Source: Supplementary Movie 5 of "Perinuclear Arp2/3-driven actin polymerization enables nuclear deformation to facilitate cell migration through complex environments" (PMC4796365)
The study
The authors load immature mouse bone-marrow-derived dendritic cells into microfabricated channels, about 7 µm wide, that contain narrow constrictions of defined size, film the cells as they migrate, and ask how cell and nucleus behave there and what the cytoskeleton does.

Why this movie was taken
Most channels in the study are coated with fibronectin. Here they are coated with PLL-PEG, which prevents adhesion complexes from forming. Cells come from LifeAct-GFP mice (green, actin filaments); DNA is stained with Hoechst (red, nucleus). Constrictions are 15 µm long with a 2 x 3.5 µm cross-section. The movie opens with a title card. In the labelled frame seen, the upper strip is the green and red merge and the lower strip is Hoechst alone in grey. Movies of single channels are joined one after another, so the clock (hours:minutes) may restart. Scale bar 15 µm; the frame interval is not stated for this movie.

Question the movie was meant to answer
In non-adhesive channels, how are actin filaments distributed over time in cells migrating through a narrow constriction, and how do the cell and its nucleus behave?

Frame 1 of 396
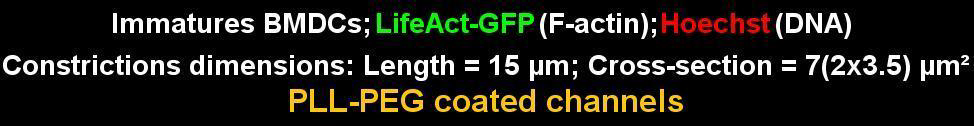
Immature dendritic cells patrol tissues and must squeeze through gaps narrower than their nucleus, the bulkiest and stiffest organelle they carry. Here, bone-marrow-derived cells crawl along channels about 7 µm wide until they meet a constriction 15 µm long and only 2 × 3.5 µm in section, which the cytoplasm can enter easily but the nucleus can enter only by deforming strongly. LifeAct-GFP reports where actin filaments accumulate, whether at the leading edge, the rear cortex or around the nucleus, and Hoechst reports the position and shape of the DNA.

In other work, confined leukocytes migrate with little or no integrin adhesion, using actin flow, friction against the walls and myosin II contraction. PLL-PEG prevents adhesion complexes from forming, so the experiment asks whether a cell without these anchors can still drive its nucleus through, and where it places actin while doing so. If filaments gather around the squeezed nucleus here, that gathering cannot depend on adhesion complexes; if they do not, adhesion may be needed, though other causes would remain possible.

This frame is only the title card stating these conditions. No cell is visible yet, so it says nothing about actin distribution, nuclear shape or migration.

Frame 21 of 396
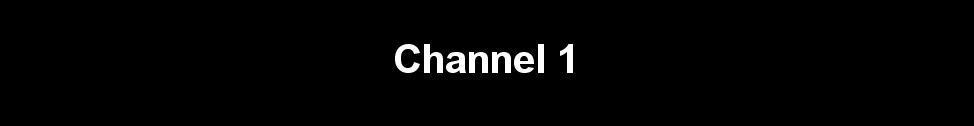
No cell has appeared yet: this is the label introducing the first channel, so the frames still give no evidence about actin, the nucleus or migration. It does tell us that what follows is one channel's recording, to be read as its own story, and that cells in later channels are separate tests of the same non-adhesive condition.

The useful thing to watch for is order. If LifeAct-GFP rises beside the nucleus only once the Hoechst-stained DNA begins to narrow at the constriction, then nuclear deformation could be what triggers actin assembly there. If actin is already gathered before the nucleus arrives, it more probably belongs to the cell's general migration machinery, such as the leading edge or the contractile rear.

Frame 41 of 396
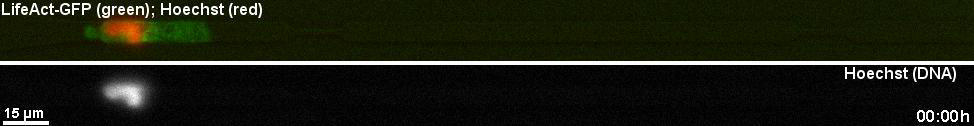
The first dendritic cell fills the width of its channel and stretches to roughly 40 µm, so the walls have already moulded it into a plug before the narrow passage. The faint narrowing of the channel that probably marks the constriction lies well beyond the end of the cell, so this is the cell's unsqueezed baseline. The nucleus, about 14 µm long, is already bent and lobed in the Hoechst signal, so an irregular shape alone will not prove that the constriction deformed it.

LifeAct-GFP is spread fairly evenly through the long stretch of cytoplasm on the constriction side and the shorter stretch on the other, with no clear actin shell around the nucleus. A slightly brighter patch beside the nucleus is too weak to count as an accumulation. If the cell is heading for the constriction, its nucleus sits toward the rear, but one time point cannot show direction.

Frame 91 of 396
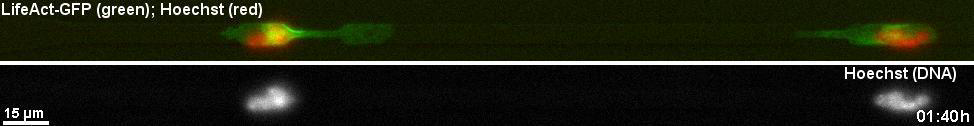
Without adhesion complexes, the first dendritic cell threads its nucleus through both of the channel's constrictions, covering about 280 µm in 50 minutes. The nucleus is drawn into a dumbbell about 27 µm long at 00:10, is compact again by 00:14, and runs at about 7 µm/min to the second mouth. It waits there from 00:34 to 00:40, is threaded at 00:42 and is out by 00:44. LifeAct-GFP in the neck is modest while only the front occupies it (00:06, 00:38), becomes about three times brighter at the entry end beside the squeezed DNA (00:08, 00:42), and still lights the exit half just after the nucleus has left (00:14, 00:44). Actin thus gathers as the nucleus is squeezed and briefly outlasts it.

After a cell-free period (00:52–01:24), one cell enters from the near end and another, by 01:36, from the far end. At 01:40 the near cell's nucleus has just reached the first mouth behind a front that already spans the neck; LifeAct-GFP is strongest over the nucleus's leading half and into the neck, probably cortex or actin assembled beside the compressed nucleus. The far cell is sending a thin process into the second constriction.

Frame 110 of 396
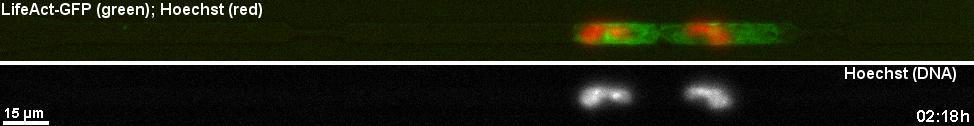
Both dendritic cells get their nuclei through a constriction without adhesion complexes, travelling toward each other but with very different delays. The far cell's nucleus is drawn into a long thread from 01:44 and is out by 01:54. The near cell's nucleus waits at the mouth from 01:40 to 01:58. Meanwhile its front beyond the exit shrinks to a small actin-rich bulb, then extends again from 01:52; only afterwards is the nucleus threaded, at 02:00, and free within about two minutes. Renewed protrusion may therefore help to bring the nucleus in.

LifeAct-GFP fills the near cell's neck by 01:58 as brightly as any neck in this channel, although its exit half still holds almost no DNA, so bright neck actin can precede the nucleus. A bright patch also leads the far cell's nucleus in the wide channel at 01:56–02:00. Cortex concentrated in a thin tube, flow or local assembly could each contribute.

The cells meet around 02:04 and cannot pass each other. Both stall until 02:10; then the near cell keeps going while the far cell reverses, extending new cytoplasm ahead of its nucleus, and the pair moves on at 5–6 µm/min. That suggests contact-triggered repolarisation, though pushing or fluid pressure from the neighbour may contribute.

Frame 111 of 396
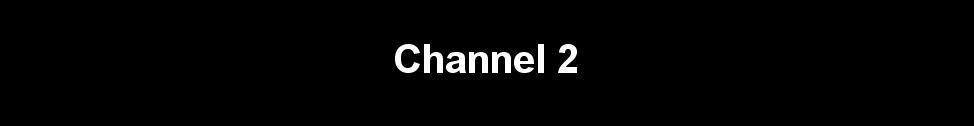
This label opens a second channel, so no cell is in view and the system shows nothing new; whatever follows comes from different dendritic cells under the same non-adhesive condition.

The first channel closes at 02:18 with its two cells still touching end to end. Each nucleus has sprung back from a long thread to a bent, lobed body about 15 µm long, so the stretching was largely reversible. LifeAct-GFP again spreads through most of the cytoplasm of both cells, but a patch still overlaps the leading part of the near cell's nucleus in the wide channel. Actin near the nucleus is therefore not limited to time spent in the constriction, although cortex above or below the nucleus could produce that overlap.

That channel cannot separate actin newly assembled beside the nucleus from cortex crowded into a thin tube. A cell travelling alone here would help: LifeAct-GFP that rises beside the trapped nucleus, but not in an equally narrow nucleus-free neck, would favour local assembly.

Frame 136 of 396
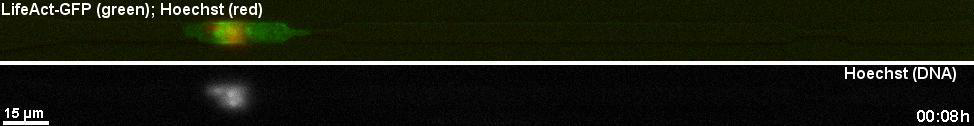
A lone dendritic cell now supplies the test the first channel could not, migrating without adhesion complexes and without a neighbour to push it. At 00:00 its rear bulges wider than its front, probably because it is still leaving the wider entry region, and a small bright LifeAct-GFP patch marks that rear, possibly contractile cortex. By 00:08 the nucleus has advanced about 60 µm (7–8 µm/min), the cell has lengthened from about 32 to 43 µm, and a thin tip has entered the first constriction.

The nucleus, still about 13 µm short of the mouth, has already gone from compact to bent and lobed, so the constriction did not cause this change; forces in the moving cell or rotation of a lobed nucleus could. LifeAct-GFP overlaps its leading half before any squeezing, possibly cortex above or below it, while the tip inside the constriction stays dim. Narrowness alone therefore does not make the signal bright, though so thin a tip holds little material.

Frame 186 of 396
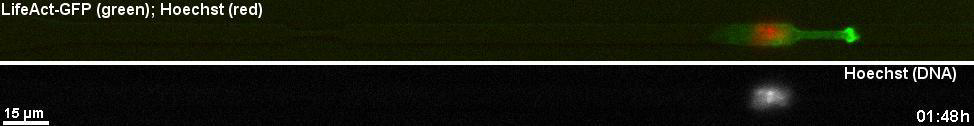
Without adhesion complexes, this dendritic cell squeezes its nucleus through the first constriction but backs out of the second, reversing direction three times. DNA enters the first neck at 00:12 and is out by 00:26. The cell reaches the second mouth by 00:46, turns back before its nucleus enters, retreats about 107 µm by 01:00 at roughly 8 µm/min, turns again and returns by 01:16. From 01:20 to 01:46 its nucleus spans the second constriction as a dumbbell about 30 µm long that advances only about 5 µm, then withdraws to the near side by 01:48. Nuclear entry therefore does not commit the cell to passing.

LifeAct-GFP brightens at the entry end of the neck as DNA enters (00:14, 01:20), whereas the nucleus-free neck at 01:18 is about three times dimmer there, which favours actin gathering with the squeezed nucleus. The bright zone then shifts to the exit end, at 00:18–00:24 and again at 01:28–01:32, when the nucleus moves only a few micrometres. It is therefore not simply carried along by the DNA; cortical flow or assembly at a new site could explain it. As the nucleus backs out, the front beyond the exit collapses into a bright knob, probably the old front becoming a contractile rear, so actin also gathers where no nucleus is present.

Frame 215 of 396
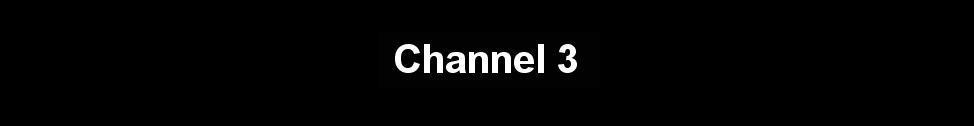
Without adhesion complexes, this lone dendritic cell keeps changing polarity yet carries its nucleus back through the first constriction and on toward the entry. The knob has withdrawn by 01:52 while the nucleus retreats at about 6 µm/min, which supports reading it as a contractile rear. The cell turns inward around 02:02 and back again around 02:10, before its nucleus reaches the second constriction. With no neighbour touching it, these reversals probably reflect unstable internal polarity, perhaps because weak grip does not reinforce one front.

At 02:26 the front spans the first constriction while the nucleus waits outside, and LifeAct-GFP in this nucleus-free neck is modest. DNA enters at 02:28 and spans the neck at 02:30–02:34 as the signal rises about twofold, first at the end where the nucleus came in. The bright zone shifts toward the leading end by 02:38, when the nucleus is out, and the cell runs away toward the entry by 02:44. This matched comparison supports actin gathering with the squeezed nucleus, though crowding and rearward cortical flow may contribute. A weaker band at the unsqueezed nucleus's front at 02:18 shows that squeezing is not its only cause. Channel 3 has only its label so far.

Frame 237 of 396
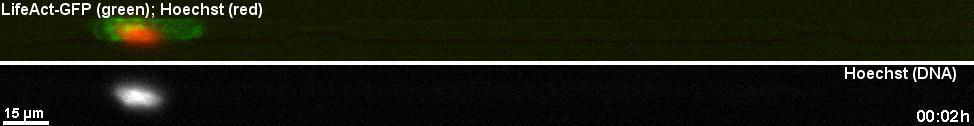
A new, solitary dendritic cell provides a third test of the non-adhesive condition, and it is already migrating inward before any squeezing: its nucleus advances about 19 µm between 00:00 and 00:02, roughly 9–10 µm/min. The cell is about 36 µm long and its front lies roughly 30 µm short of the first constriction. More cytoplasm lies ahead of the nucleus (about 14 µm) than behind it (about 7 µm), so the nucleus sits toward the rear, behind a long cytoplasmic front.

The nucleus is a smooth oval about 16 µm long, without the bends and lobes of the earlier cells, so later narrowing should be easier to attribute to the constriction. It lies against one wall, and LifeAct-GFP is brighter along its other side and at the rear, probably because the nucleus displaces cytoplasm and cortex there. One-sided actin beside the nucleus therefore does not require squeezing; slight blur limits finer reading.

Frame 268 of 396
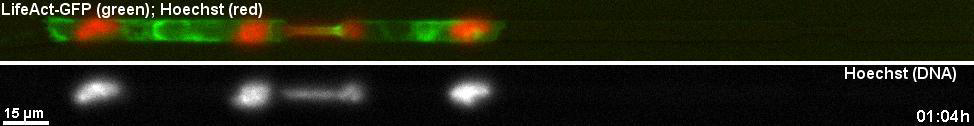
Without adhesion complexes, the first dendritic cell gets its nucleus through the first constriction in about 12 minutes (00:08–00:20), mostly as a dumbbell about 25 µm long. It then runs at 9–10 µm/min to the second, where LifeAct-GFP in the nucleus-free neck is modest at 00:34 and about three times brighter at the entry end at 00:38–00:46, once a DNA thread has entered. The exit end stays dim although DNA reaches it, so squeezed DNA does not brighten actin evenly, and actin already sits between the lobes of the unconstricted nucleus at 00:22. The nucleus stops advancing, backs out at 00:48–00:50 and returns with the cell, so partial entry does not commit it to passing.

Three more cells queue from the entry. The leader's nucleus starts threading the first constriction at 00:40 and is still inside at 01:04, so neighbours pressing behind do not guarantee quick passage. LifeAct-GFP in its DNA-filled neck is only about as bright as in other cells' nucleus-free necks; either strong actin is not always present or this cell carries less reporter. Its entry-side bulb empties into the neck while an exit-side bulb grows. The remaining signal shifts toward the exit by 00:58, before the returning cell meets its front around 01:02 and may add resistance.

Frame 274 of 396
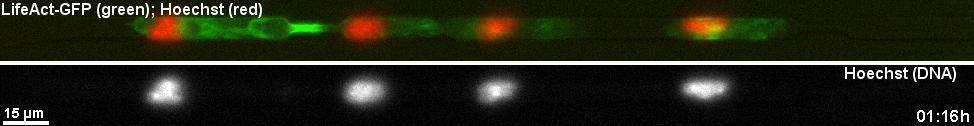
Without adhesion complexes, passage time varies greatly between dendritic cells in the same constriction. The leader's nucleus, inside since about 00:40, finally slides out between 01:04 and 01:10, after roughly half an hour. The follower's nucleus begins to enter at 01:12, spans the constriction as a thread about 24 µm long at 01:14, and is out and rounded by 01:16. Nuclear orientation, stiffness or the cleared exit could explain this speed.

Meanwhile, the returning cell concentrates LifeAct-GFP at the end facing the leader, detaches by 01:10 and runs toward the second constriction at 9–10 µm/min. This suggests contact-induced repolarisation, with that actin becoming its rear. The leader's DNA was already shifting before the gap opened, so resistance was not the only brake.

As the follower's nucleus leaves, LifeAct-GFP stays intense in the now DNA-free entry half of the neck, ahead of a cortex-rimmed rear bulb. Bright neck actin therefore does not need a nucleus at that moment; it may be actin left from squeezing or a contracting rear.

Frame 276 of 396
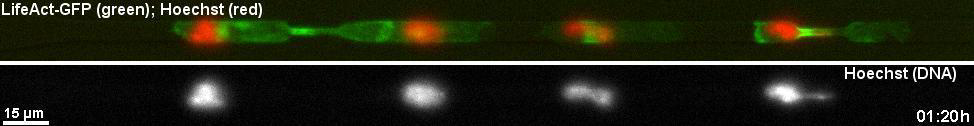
Without adhesion complexes, the returning dendritic cell drives its nucleus back into the second constriction within about two minutes of reaching the mouth. LifeAct-GFP in its neck is modest at 01:18, while the nucleus waits outside; by 01:20 it is about four times brighter at the mouth and twice as bright midway along the DNA thread, but unchanged near the exit. This repeats the matched comparison favouring actin gathering beside squeezed DNA, although cortex crowded into the funnel could contribute. The cell's front has already swollen beyond the exit.

The follower's rear bulb disappears from the entry side by 01:20, and its nucleus advances about 13 µm in those two minutes, twice the previous step. Its rear was therefore probably holding it back until contraction pulled it through, though the queued cell's front may now occupy the neck and exit-side bulge.

The leader's nucleus becomes two-lobed in the wide channel, with LifeAct-GFP shifting from behind it to between the lobes. Actin can thus gather beside a bending nucleus without a constriction.

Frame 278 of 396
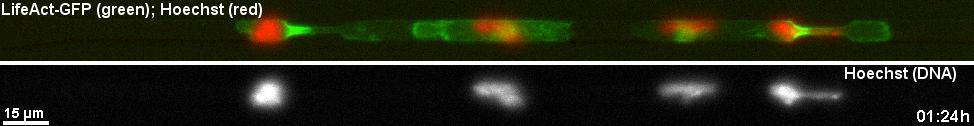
The queued dendritic cell shows actin gathering before its nucleus is squeezed. The nucleus advances at about 5 µm/min to the first mouth and still lacks a DNA thread at 01:24, yet LifeAct-GFP already forms a bright wedge just inside the neck. At 01:22 that signal lay ahead of the nucleus in the wide channel, so pre-existing cytoplasmic actin is probably being crowded into the funnel. This weakens squeezing as the necessary trigger. The bright neck at 01:20 was probably the follower's trailing rear: by 01:22 its actin-rich tail lies beyond the exit and the neck is dim.

The returning cell's passage slows. Its rear cortex closes onto the nucleus by 01:22, and the DNA tip creeps about 3 µm further by 01:24, but most DNA remains at the mouth, where LifeAct-GFP is brightest. Its front meanwhile retracts about 9 µm into a cortex-rimmed bulb, suggesting weakened protrusion or pressure rounding. The leader, at 7–9 µm/min, closes in behind.

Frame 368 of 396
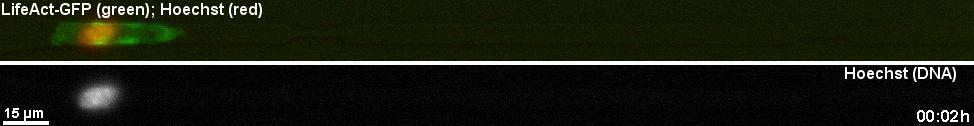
A lone dendritic cell in a fourth channel gives the clearest separation so far between nucleus-filled and nucleus-free necks. Its nucleus is threaded through the first constriction at 00:10–00:14 and out by 00:16, and LifeAct-GFP in the neck rises about threefold overall as the DNA passes. The cell then puts only its front through the second constriction (00:30–00:36), turns back at 9–19 µm/min, and puts only its front into the first from the far side (00:48–00:54). Both nucleus-free necks stay modest and the nucleus never enters. It turns again, waits at the second mouth from 01:08, and gets its nucleus through between 01:20 and 01:24. Each time, bright actin fills the DNA-free neck for several minutes afterwards and moves toward the exit (00:16–00:18, 01:24–01:28), so it outlasts squeezing, perhaps as slowly disassembling filaments or a contracting rear.

A different cell, alone in a fifth channel, now heads inward, its nucleus advancing about 15 µm between 00:00 and 00:02. It is about 40 µm long, with a tapering front still some 35 µm from the first constriction. The nucleus is a slightly tilted oval about 14 µm long, and LifeAct-GFP already overlaps it, probably as cortex above or below, so any later brightening should be judged against this baseline. The fate of channel 3's cells after 01:24 is not shown.

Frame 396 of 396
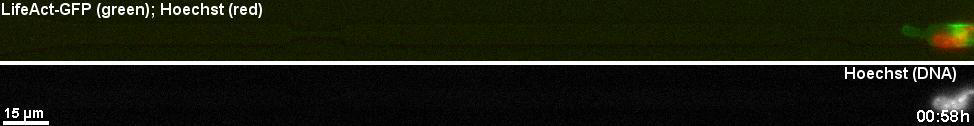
Without adhesion complexes, this dendritic cell drives its nucleus through both constrictions without a visible reversal, so the earlier cells' polarity changes are not an inevitable result of losing grip. The nucleus waits at the first mouth behind its advancing front (00:06–00:10), becomes a thread about 24 µm long at 00:12, is compact and out by 00:16, and runs at about 7 µm/min to the second mouth. It is threaded again by 00:38, advances only about 12 µm by 00:48 and is out by 00:52, so squeezing is the slow step. By 00:58 it is lobed and leaving view.

LifeAct-GFP is brightest along the rear half of the threaded DNA at 00:12 and 00:38–00:42. It shifts toward the exit, roughly with the nucleus, by 00:48, while the rear bulb stays dim, but it also remains bright in the neck after the DNA has left (00:16, 00:52). Actin may assemble around the nucleus and be left behind it, or be cortex swept along by a contracting rear; the frames cannot separate these. In other work, Arp2/3-driven actin assembles around dendritic-cell nuclei at constrictions and helps them pass (PMC8177636). Actin also overlaps the unsqueezed nucleus at 00:20.

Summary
Dendritic cells in PLL-PEG-coated channels migrate without adhesion complexes, probably by actin flow, wall friction and contraction. Unsqueezed nuclei usually move at 5–10 µm/min, with bursts up to 19 µm/min, and slow down at constrictions. There the DNA is drawn into threads or dumbbells about 25–30 µm long, which become compact again after exit.

In channel 1, one cell clears both constrictions (00:10, 00:42); two later cells pass from opposite ends (01:44–02:02) and meet, and one reverses. In channel 2, a lone cell passes the first constriction (00:12–00:26), reverses repeatedly, holds its nucleus in the second for about 26 minutes (01:20–01:46), backs out, and recrosses the first (02:28–02:38). In channel 3, one cell passes the first constriction by 00:20 and backs out of the second (00:48–00:50); a queued leader's nucleus takes about 30 minutes (00:40–01:10), its follower's about four (01:12–01:16). In channel 4, a lone cell passes the first constriction, twice sends only its front into one and turns back, then passes the second (01:20–01:24). In channel 5, a cell clears both by 00:52 without visible reversal.

LifeAct-GFP in necks containing DNA is on average about twice as bright as in necks without it, but it also marks rears, fronts and unsqueezed nuclei.

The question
The movie answers partly. It clearly shows that adhesion complexes are not needed for cells and nuclei to pass, and that actin filaments still gather in the neck around squeezed nuclei, usually first at the entry end and later toward the exit. The best evidence compares front-only with DNA-filled necks: channel 2 (01:18 versus 01:20; 02:26 versus 02:32), channel 3 (00:34 versus 00:44) and channel 4 (00:34 versus 01:22).

It does not show whether this actin is newly assembled, flows in or is crowded cortex, or whether it deforms the nucleus. Actin can precede the DNA (channel 1, 01:58; channel 3, 01:24), outlast it by minutes (channel 4, 01:24–01:28; channel 5, 00:16), or stay weak around a threaded nucleus (channel 3's leader). No adhesive control or actin inhibition is shown here. In other work, inhibiting Arp2/3 reduced nuclear passage (PMC8177636).

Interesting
1. Cells often reverse, even alone (channels 2 and 4) or after partial nuclear entry (channels 2 and 3). Weak grip may fail to stabilise one front. The reversals are certain; the cause is a guess. Compare reversal rates on fibronectin and PLL-PEG, and image myosin II with LifeAct.

2. Cells that collide repolarise, and in channel 3 the actin-rich contact end seems to become the rear (01:04–01:10; channel 1 also shows a reversal). This could be contact-triggered signalling or mechanical pushing. My confidence is low to moderate, because lone cells reverse too and only two encounters are seen. Replace the neighbour with an inert plug or apply pressure, and image RhoA activity.

3. Bright actin stays in the neck after the nucleus has left and moves toward the exit, and actin also lies between the lobes of nuclei bending outside constrictions (channel 3, 00:22 and 01:20). Perinuclear assembly may therefore merge with rear contraction. That the signal persists is certain; its source is not. Photobleach the neck to measure turnover, image myosin II, use confocal sections with a nuclear-envelope marker, and inhibit Arp2/3.

